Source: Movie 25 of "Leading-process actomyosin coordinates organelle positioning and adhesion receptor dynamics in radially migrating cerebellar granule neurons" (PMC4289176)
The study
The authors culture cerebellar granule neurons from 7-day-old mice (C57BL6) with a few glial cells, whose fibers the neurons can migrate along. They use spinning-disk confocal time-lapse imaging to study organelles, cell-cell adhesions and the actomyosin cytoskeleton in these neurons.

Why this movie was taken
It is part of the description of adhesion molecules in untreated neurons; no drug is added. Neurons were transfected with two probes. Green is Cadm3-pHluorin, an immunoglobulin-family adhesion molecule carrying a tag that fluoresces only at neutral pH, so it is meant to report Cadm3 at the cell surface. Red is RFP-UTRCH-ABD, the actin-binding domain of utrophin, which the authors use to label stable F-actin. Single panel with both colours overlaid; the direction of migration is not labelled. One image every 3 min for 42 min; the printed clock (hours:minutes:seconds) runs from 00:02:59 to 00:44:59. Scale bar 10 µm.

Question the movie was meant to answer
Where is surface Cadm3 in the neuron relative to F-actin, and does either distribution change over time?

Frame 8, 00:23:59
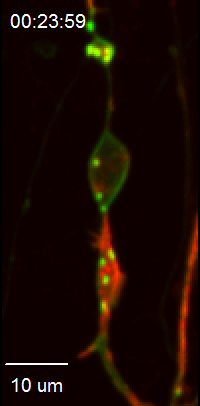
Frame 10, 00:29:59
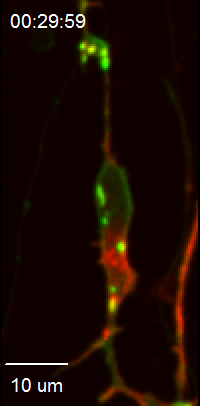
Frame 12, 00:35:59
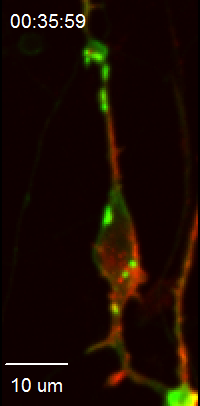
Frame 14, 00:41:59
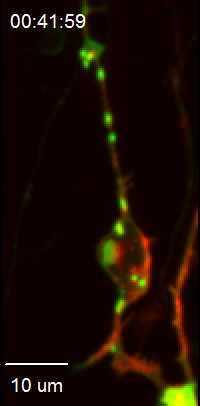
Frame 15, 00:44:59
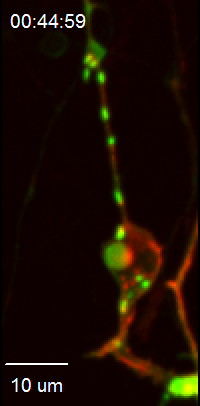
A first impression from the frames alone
One Cadm3 punctum appears to hold position for about 24 min while the actin swelling and soma move up to it. Seen: a punctum near the same place ahead of the soma recurs from frame 7 to frame 15, within about 1 µm along the migration axis, while the soma rear advances well over 10 µm. The F-actin around it changes from dense to sparse and back. This is longer than the interval given in the notes. Inference: a fixed adhesion that outlasts changes in its actin, and so could act as a clutch point or mark where the soma will stop. The soma front ends up at it and then pauses. Identity across 3-min gaps is not proven, and a site that repeatedly captures new Cadm3 would look the same.

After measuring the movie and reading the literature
Cell body moves up to a nearly stationary spot
In one crawling young neuron, a spot of an adhesion protein stays within about 1.3 µm along the direction of travel (2 to 3 µm after drift checks) for 24 minutes while the rear of the cell body moves about 14 µm, a behaviour the source paper already plots for this very cell.

The tests that would settle the mechanism cannot be run on these files: bleaching or fast imaging of this spot, a labelled glial partner, a surface quench, and ablation or force measurement. The one check of the stop-mark idea that could be made came out against it, because in Movie 27 the soma goes on past a comparable Cadm3 site.

Granule neurons draw the cell body toward an actin-rich swelling in the leading process. In this cell, one Cadm3 spot stays within 1.34 µm along the axis from frame 7 to 15, while the soma rear moves about 14 µm. Drift checks loosen the hold to 2.0 µm with one landmark and 3.1 µm with a less reliable one, still far below the soma's movement. No other band is occupied in all nine frames, and random placement never gave so long a run, though that null ignores persistence. The local actin label drops from 190 to 84 and returns only to 133.

Several measurements narrow the claim. The spot shifts about 4 µm sideways. The swelling is already beside it at frame 7 and moves up only slightly. Another spot travels with the soma. Earlier frames do not show the same hold, and frame 6 is dim. Identity between frames is unproven.

A measured repeat exists in one of four usable movies: in Movie 27 a spot recurs for about 57 minutes, without drift correction and with about 9 µm of sideways shift. Movie 21 is weak because the soma hardly moves in those frames. Movies 31 and 32 agree by eye only.

The best reading is a contact site that stays roughly in place while its receptors exchange. The paper's FRAP half-time for Cadm3 of about 4 seconds makes a fixed set of molecules over 24 minutes unlikely, although that was measured in other cells. Adhesion, load and clutch roles are inferred. The soma's pause is three frames in one cell.

The paper already contains the finding. Fig. 8H, this cell's kymograph, shows the vertical band and the soma front meeting it near 38:59. The text describes somas moving past leading-process adhesions and assigns them traction. Later work treats JAM-C puncta there as likely substrate contacts, and clutch models are standard. What is left as new is one spot's dwell time with a drift check, so novelty is low.

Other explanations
(1) A site that captures successive puncta, about 0.15: permitted by 3-min gaps and unclear onset; against it, steady brightness and usually one spot there. (2) Neutral intracellular compartment or aggregate at the neck, about 0.08: no surface control; against it, other spots move with the soma while this one does not. (3) Drift or projection artefact, about 0.03: the hold loosens to 2-3 µm under correction but stays far below 14 µm; movies come from 10-µm z-stacks, so depth can be merged. Separate add-on claims: the site sets where the soma stops, about 0.05, with a 3-frame pause in 1 cell for and 1 cell (Movie 27) against; the site is a clutch, compatible but untested.

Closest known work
Nearest: PMC4289176 (source, opened), same cell, same behaviour plotted; left as new is only one spot's dwell and drift check. PMC5331215 (opened, passages): JAM-C puncta in the proximal leading process suggested as substrate contacts, and cites traction force before soma movement; different receptor, no dwell seen in the passages read. PMC7490296 (review, opened, passages): clutch and traction framework; no Cadm3 in the passages read. PMC3062553 (opened, passages): endocytosis redistributes adhesion proteins near the soma; different mechanism and cells. PMC8610420 (abstract only): stationary adhesions under moving epithelial cells.

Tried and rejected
Phase correlation on the left strip failed because of fixed text; brute-force registration was unreliable at frame 2 (r = 0.15); landmarks were used instead. Backward extension to frame 1 failed (5.9 µm). The longest-run test in Movies 21 and 27 picked other bands (y 216 and 113), so it does not support the spots cited there. A persistence-aware null and drift correction of Movie 27 were not run. Searches gave no closer Cadm3 dwell report.

